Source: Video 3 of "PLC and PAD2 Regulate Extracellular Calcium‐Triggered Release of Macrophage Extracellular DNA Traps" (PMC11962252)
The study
The authors expose human monocyte-derived macrophages from blood donors to a low dose of LPS and extracellular calcium, and use inhibitors to test what controls whether DNA leaves the cells as extracellular traps.

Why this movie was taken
It tests punicalagin, a polyphenol used to stabilise the plasma membrane. Cells differentiated with gm-CSF (as the video legend says; the main text names m-CSF cells for the related measurements) were primed with LPS (1 ng/ml), pretreated with punicalagin (25 µM) and stimulated with calcium (1 mM). Blue is DRAQ5, a DNA dye; green is Sytox Green, a DNA dye that enters cells with a leaky membrane. The grey background and reddish tints are not explained. Live confocal, single panel, 58 frames about 3 min apart, over about 3 h by the printed clock. Scale bar 10 µm.

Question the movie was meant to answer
What happens to the cells, their nuclei and their DNA staining over 3 h of calcium exposure with punicalagin present?

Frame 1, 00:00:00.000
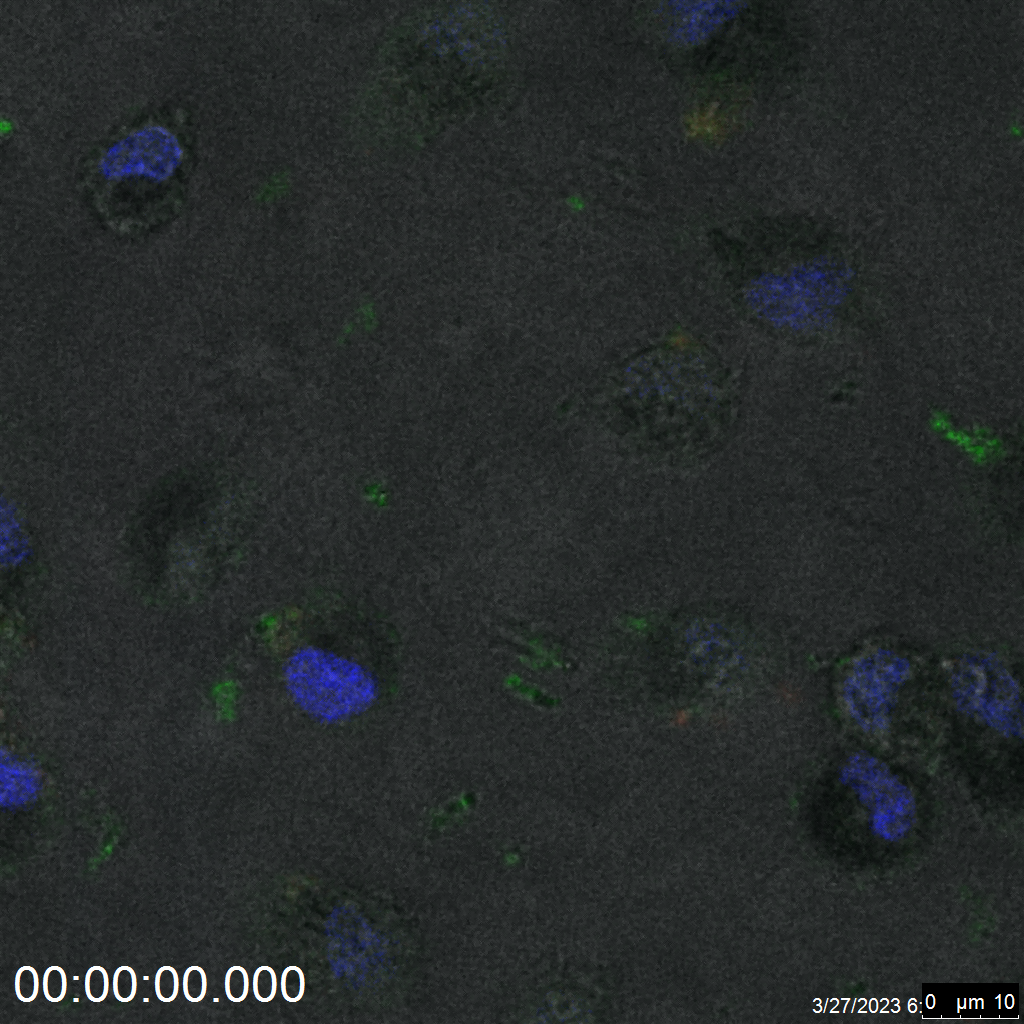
These are human monocyte-derived macrophages, primed with low-dose LPS and now given extra extracellular calcium with punicalagin on board. In a resting macrophage, chromatin stays inside an intact nucleus and the plasma membrane holds back the millimolar calcium outside. In trap-forming leukocytes studied elsewhere, excess calcium entry can activate enzymes such as PAD4, which citrullinates histones and loosens chromatin; DNA escapes only if the nuclear envelope and plasma membrane also fail. Punicalagin, expected to stabilise the plasma membrane, tests that last step: can the nucleus change while its DNA stays trapped in the cell? DRAQ5 enters living cells and reports where the DNA is, whereas Sytox Green should light a nucleus only once the membrane leaks.

At the start, the cells look intact by that test. DRAQ5 fills compact, oval to kidney-shaped nuclei roughly 10 µm long, some finely mottled, each set to one side of a granular cytoplasm, and no nucleus carries clear Sytox signal. Nuclei differ in DRAQ5 brightness, probably through dye uptake or depth relative to the focal plane. The Sytox-channel signal sits instead in small patches and rods beside or between cells. These predate any visible response, so they may be old extracellular DNA, debris or autofluorescence, and cannot be counted as new traps.

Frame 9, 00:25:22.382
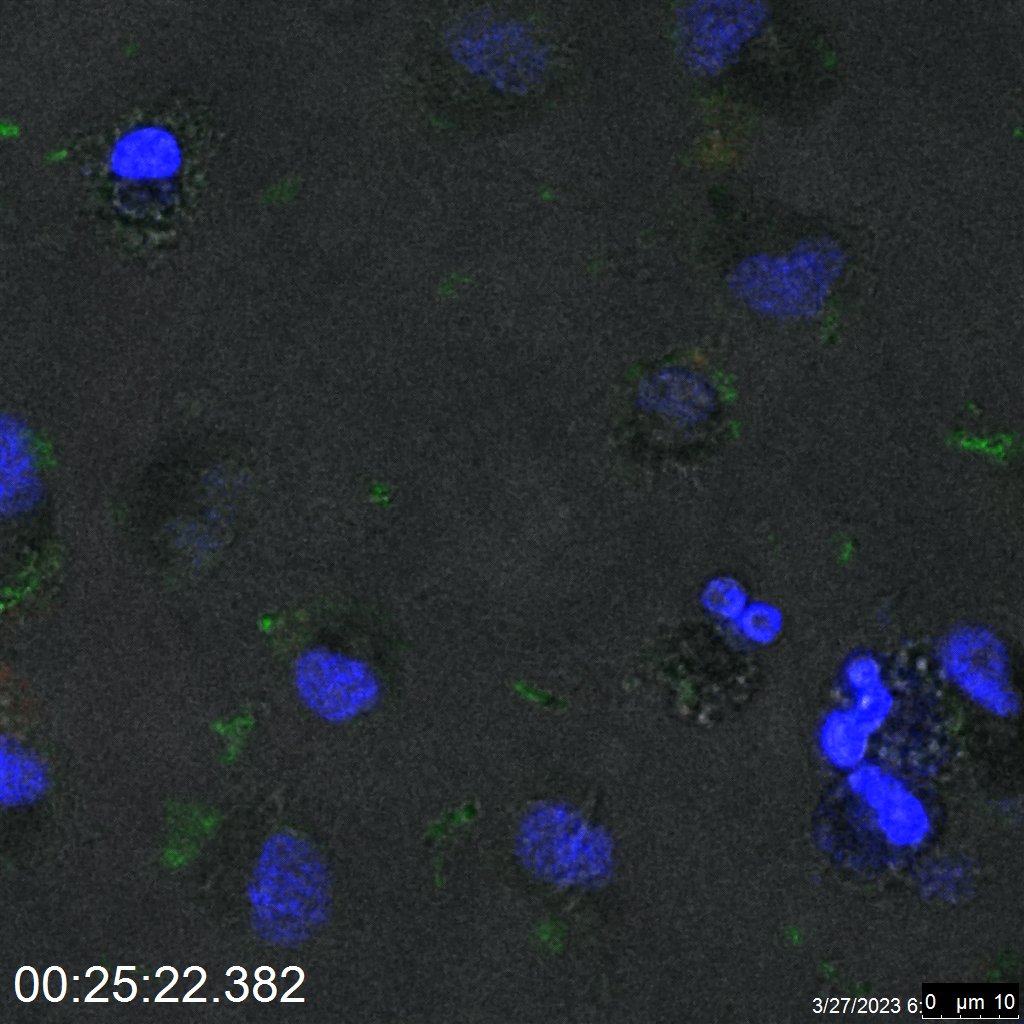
Within 25 minutes, five macrophages fill with DRAQ5, probably because injured cells take up more dye, while their nuclei do not shrink. For about 13 minutes the nuclei change little. From about 16 minutes, one cell in the cluster develops a coarse, granular cytoplasm while its nucleus brightens and folds, then pinches into bead-like lobes by 25. The isolated cell's kidney-shaped nucleus becomes a smooth, uniformly bright oval by 22 minutes, still about 8 µm long. Between 22 and 25, the cell beside the cluster goes from one rounded nucleus to two small, bright-rimmed bodies of about the same total area. The lower cluster nucleus brightens sharply, and so does the oval nucleus at the cluster's edge.

Calcium overload is the likely cause, though no calcium or caspase readout shows that. Chromatin condensation could contribute, but without contraction, easier dye entry explains the brightening better; the brightest nuclei saturate, so their smoothness may hide remaining texture. Faint DRAQ5 also spreads through some of these cells' cytoplasm, perhaps bound to RNA or leaked DNA.

None of these nuclei gains Sytox, so their membranes apparently still exclude it. Other macrophages keep mottled, oval nuclei, and some crawl, so the response is uneven.

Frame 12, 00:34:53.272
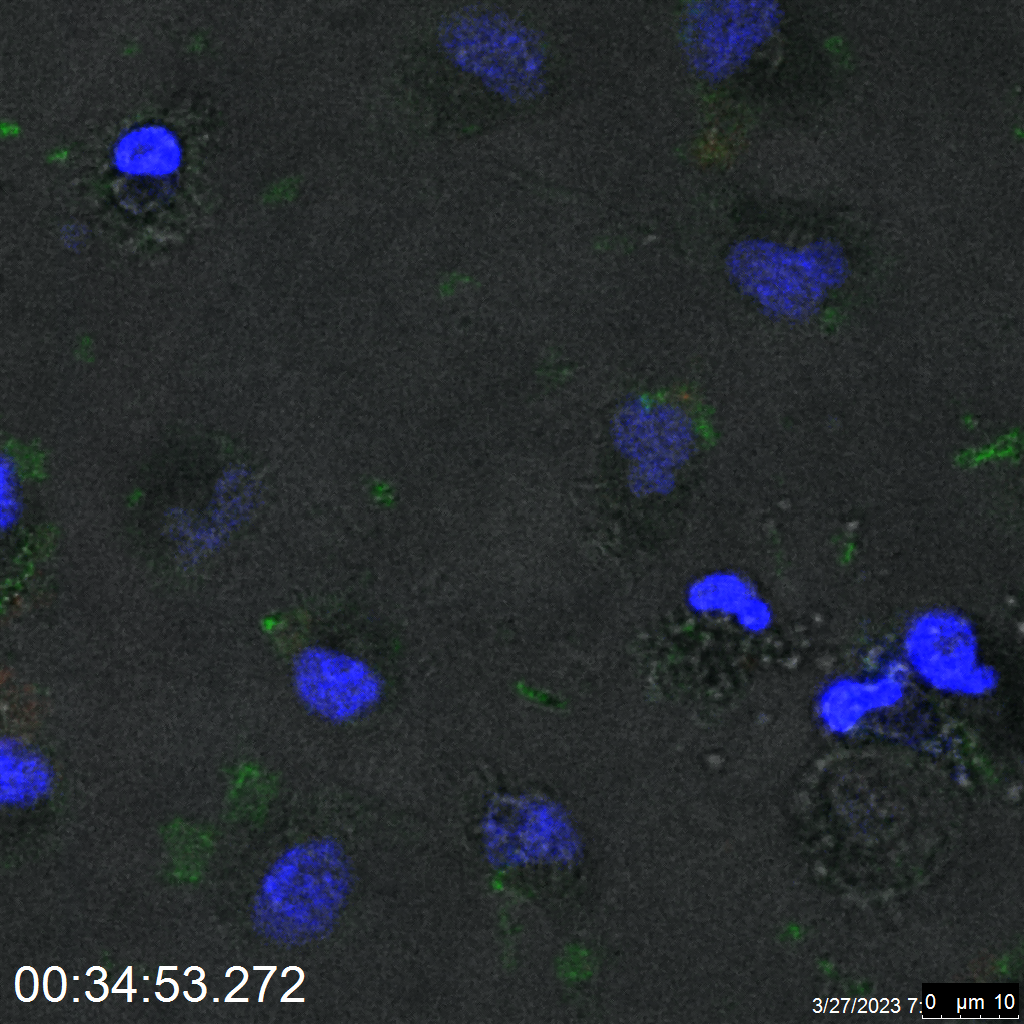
The affected macrophages keep filling with DRAQ5, and the first of them starts to come apart. At the cluster's edge, the oval nucleus that began to brighten by 25 minutes reaches about three times its earlier DRAQ5 signal by 35 without contracting, and a small lobe at one end stands out from about 28. Small unstained bodies now lie around the dying cells, probably shed membrane vesicles, which calcium entry promotes in many cells.

The lower cluster cell changes most abruptly. Its nucleus is still bright at 28 minutes, dims by 32 and has almost vanished by 35, leaving a broad, granular ghost. Its DNA may have dispersed after rupture, lost its dye, or the cell may have swollen and carried its nucleus out of focus. No Sytox flash or cloud appears, so trap release is not shown.

The two bodies noted beside the cluster now form one connected, two-lobed nucleus, so they were probably lobes cut by the optical section, not fragments. The isolated cell stays bright and compact, and less affected macrophages keep shifting position.

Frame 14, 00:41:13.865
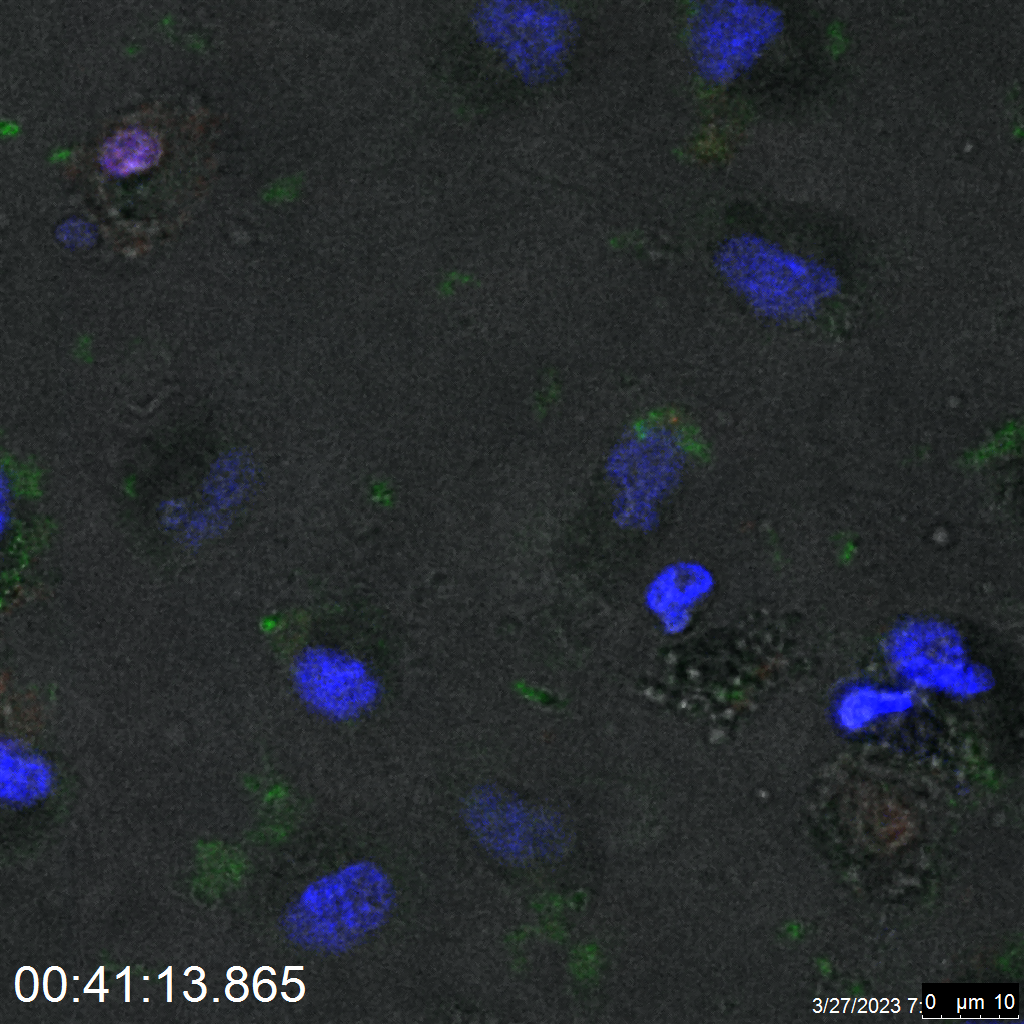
The dying macrophages now pass from DRAQ5 filling to collapse, still without a Sytox-positive cloud. The isolated cell follows the lower cluster cell's course: its nucleus loses DRAQ5 by 38 minutes and contracts, from about 40 to 23 µm² by 41, while its cytoplasm spreads into a thin, granular halo. Contraction thus comes with dye loss, not with the earlier brightening. By 41 minutes that compact nucleus gains a second, unassigned signal, which also rises in the center of the cluster ghost. This makes focus drift a weaker explanation for the ghost and suggests a shared terminal step, probably failure of the membrane or nuclear envelope. The DRAQ5 drop could reflect DNA degradation, or displacement by another dye; if the new signal is a DNA stain, the cell has become leaky but kept its DNA confined.

Beside the cluster, the bright nucleus seems to shrink at 38 minutes, then reappears as a bright kidney shape beside the coarse cytoplasmic remnant. It has probably rotated or been displaced from the cell body, rather than lost DNA. Other macrophages keep mottled nuclei, so sensitivity to calcium remains uneven.

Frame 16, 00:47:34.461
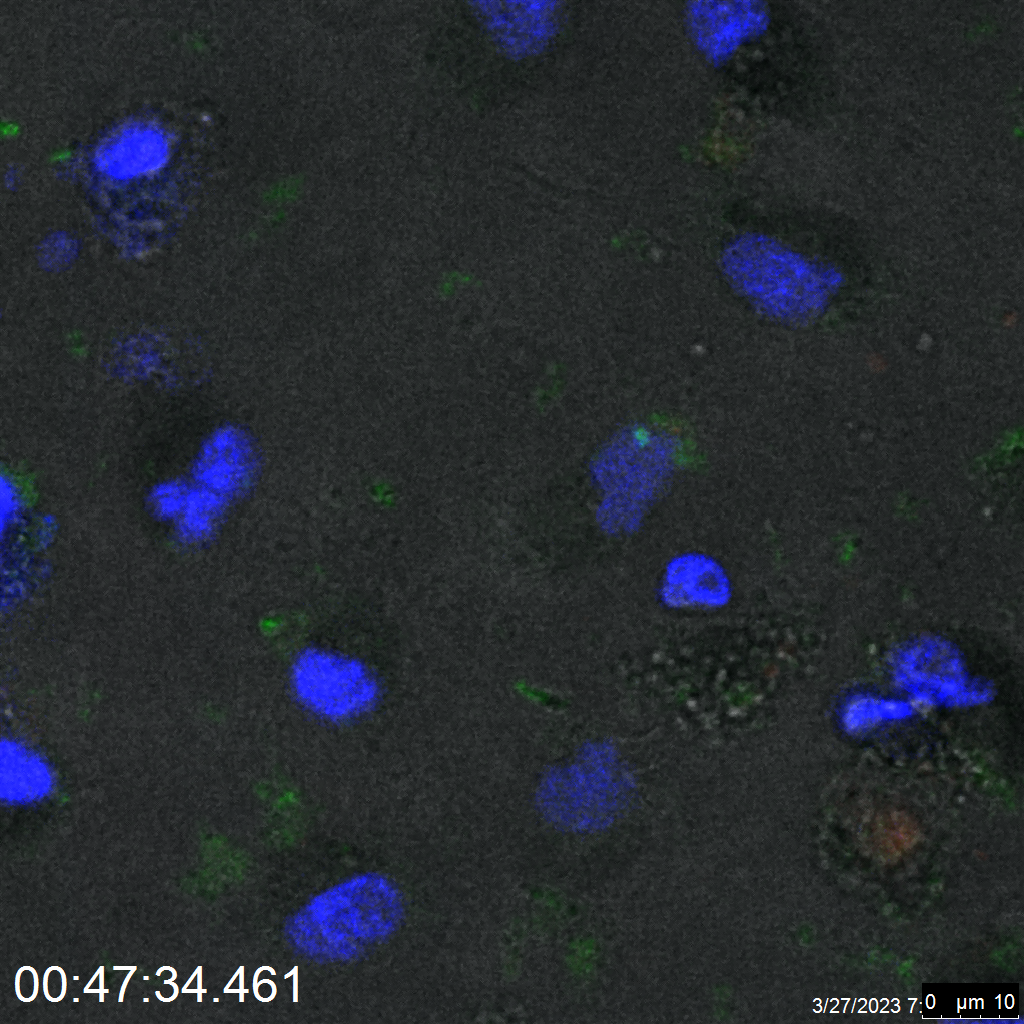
DNA in the isolated dying cell has not been destroyed: its condensed nucleus regains strong DRAQ5 between 44 and 47 minutes, after the unassigned signal peaks and then disappears. This corrects the idea that its DRAQ5 loss marked DNA degradation or a terminal step; reversible dye competition, a changed dye supply or a focus shift fits better. DRAQ5 also appears in its granular cytoplasm, perhaps on RNA or leaked DNA.

Several nearby macrophages brighten in the same three minutes, including one whose three-lobed nucleus keeps its shape, while cells farther away barely change. So local dye delivery or focus is likelier than sudden chromatin condensation, although a shared rise in dye entry is possible.

The condensed nucleus beside the cluster rounds into a dome and sits farther from its spreading cytoplasmic remnant, while the unassigned signal strengthens in the ghost's center. A pale-nucleus macrophage crawls several micrometers, so it remains active. Sytox still fills no nucleus and forms no cloud.

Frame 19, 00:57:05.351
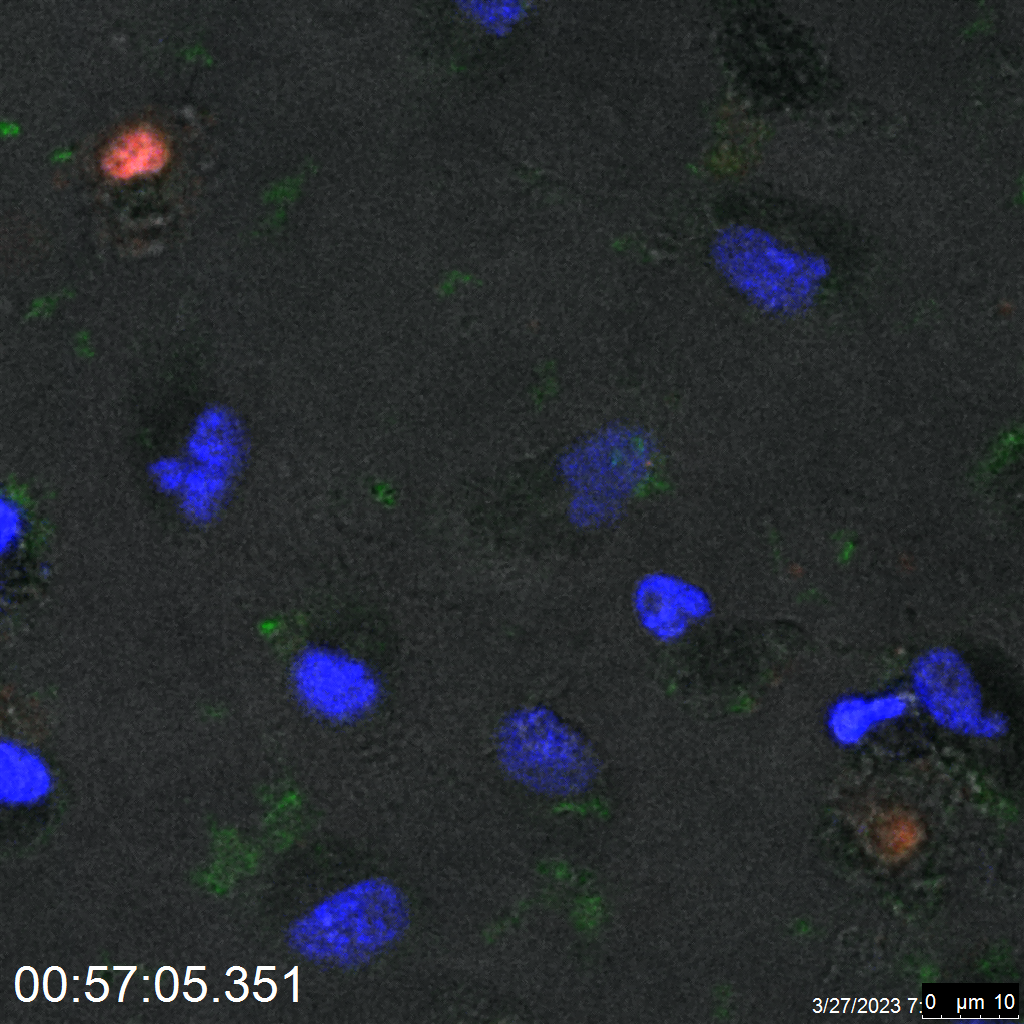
The isolated dying macrophage keeps its DNA as a compact mass while that DNA becomes accessible to something new. Over about 10 minutes the unassigned signal steadily replaces DRAQ5 across the nucleus, whose outline and mottled texture persist, and the cytoplasmic DRAQ5 disappears within the first three minutes. Neighbours keep their DRAQ5, so a general focus or dye-supply change explains this exchange poorly. The dying cell's membrane has probably become leaky, letting in another stain that competes with DRAQ5, though altered chromatin or autofluorescence is possible. The ghost's center keeps the same signal, in a compact patch.

The displaced nucleus beside the cluster narrows to a teardrop, then folds into a heart shape against the cytoplasm, which loses its coarse granules by 54 minutes. It is still deformable, so my earlier reading of collapse may be wrong: this cell could be alive, or a second macrophage could be crawling past a remnant.

The pale-nucleus macrophage crawls about 5 µm further. Sytox still shows no DNA cloud.

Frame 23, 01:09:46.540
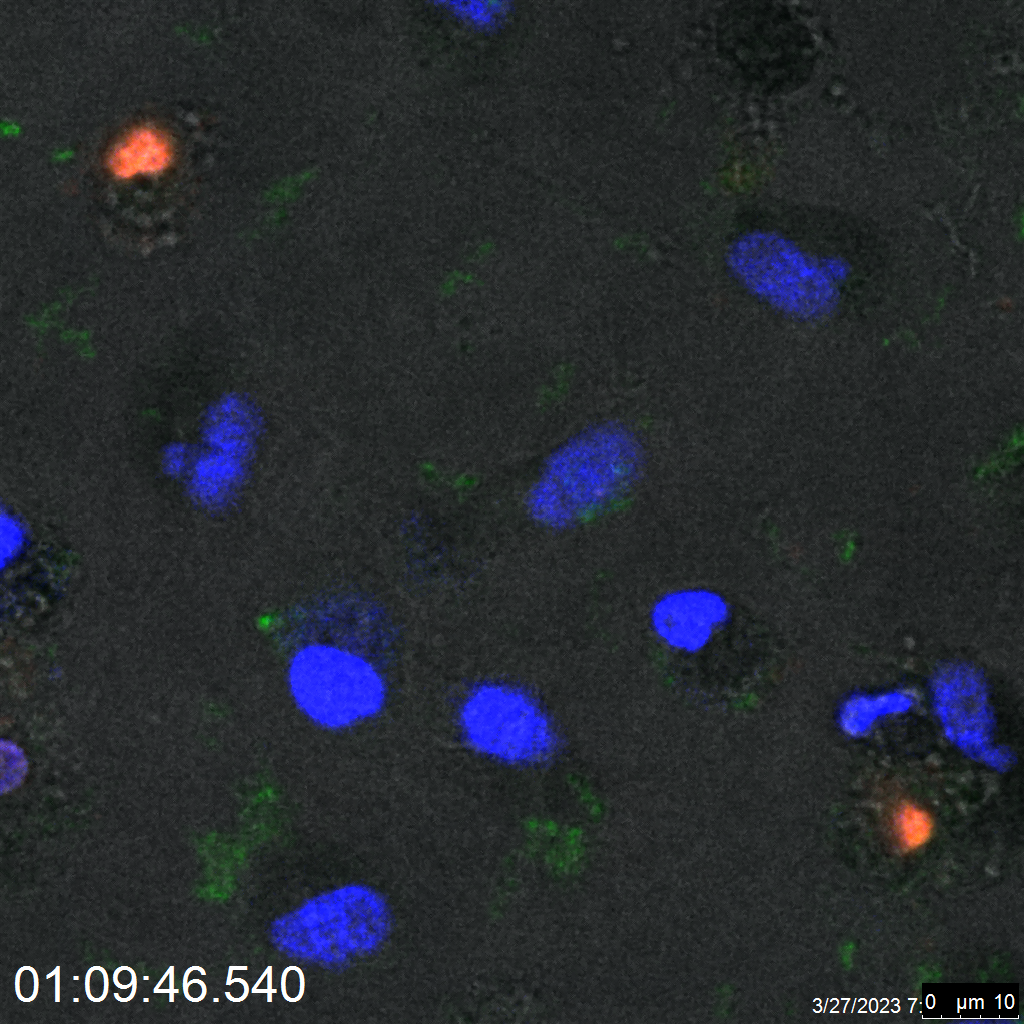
More macrophages now enter the calcium response, while DNA in the already dying cells stays compact. Between 66 and 70 minutes, two neighbouring nuclei that had changed little abruptly fill with strong, smooth DRAQ5, the smoothness partly reflecting signal saturation. DRAQ5 also appears in the cytoplasm of one, and faintly in the granular cell body trailing the pale nucleus. This resembles the filling of the first injured cells, and since one nucleus looks slightly larger, easier dye entry explains it better than chromatin packing. The 47-minute brightening calls for caution: persistence will separate injury from a dye fluctuation.

A nucleus at the left edge fills with DRAQ5 by 63 minutes, loses much of it by 66 and gains the unassigned signal by 70, making this exchange a recurring stage. In the isolated cell and the ghost's center, that signal strengthens. Its hue shifts only because it becomes brighter; no separate Sytox component rises with it. So the signal reports newly accessible DNA in cells that are probably leaky, but Sytox itself is not shown to have entered. No DNA cloud spreads: leakiness, if real, has not become trap release.

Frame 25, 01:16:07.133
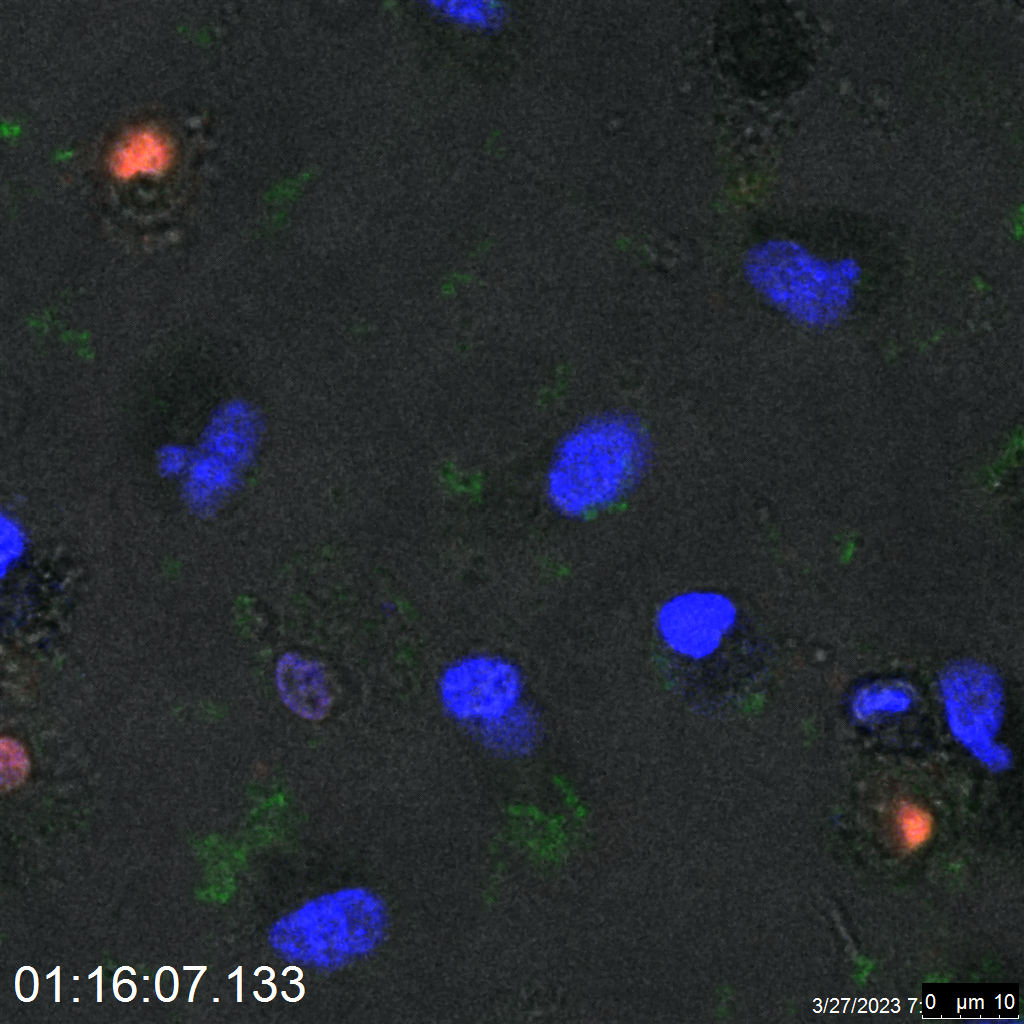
One of the two newly affected macrophages now runs from DRAQ5 flooding to nuclear collapse in about six minutes, so its brightening at 70 minutes was injury, not a dye fluctuation. By 73 minutes its nucleus has contracted and lost most DRAQ5, exposing mottled chromatin with a bright rim, and the cytoplasmic DRAQ5 is nearly gone. By 76 it has shrunk to about 7 by 5 µm and carries the unassigned signal. Because DRAQ5 falls before that signal is strong, competition alone does not explain the loss; probably the membrane failed, letting dye and soluble contents escape while another stain entered. Contraction again follows the flooding and accompanies dye loss.

Its neighbour stays bright but resolves into a rounded, mottled nucleus with a dimmer lobe, perhaps a nuclear herniation, a fold out of focus or an overlapping nucleus. The left-edge nucleus continues the dye exchange. No macrophage casts a DNA cloud: chromatin remains confined even as cells apparently become leaky.

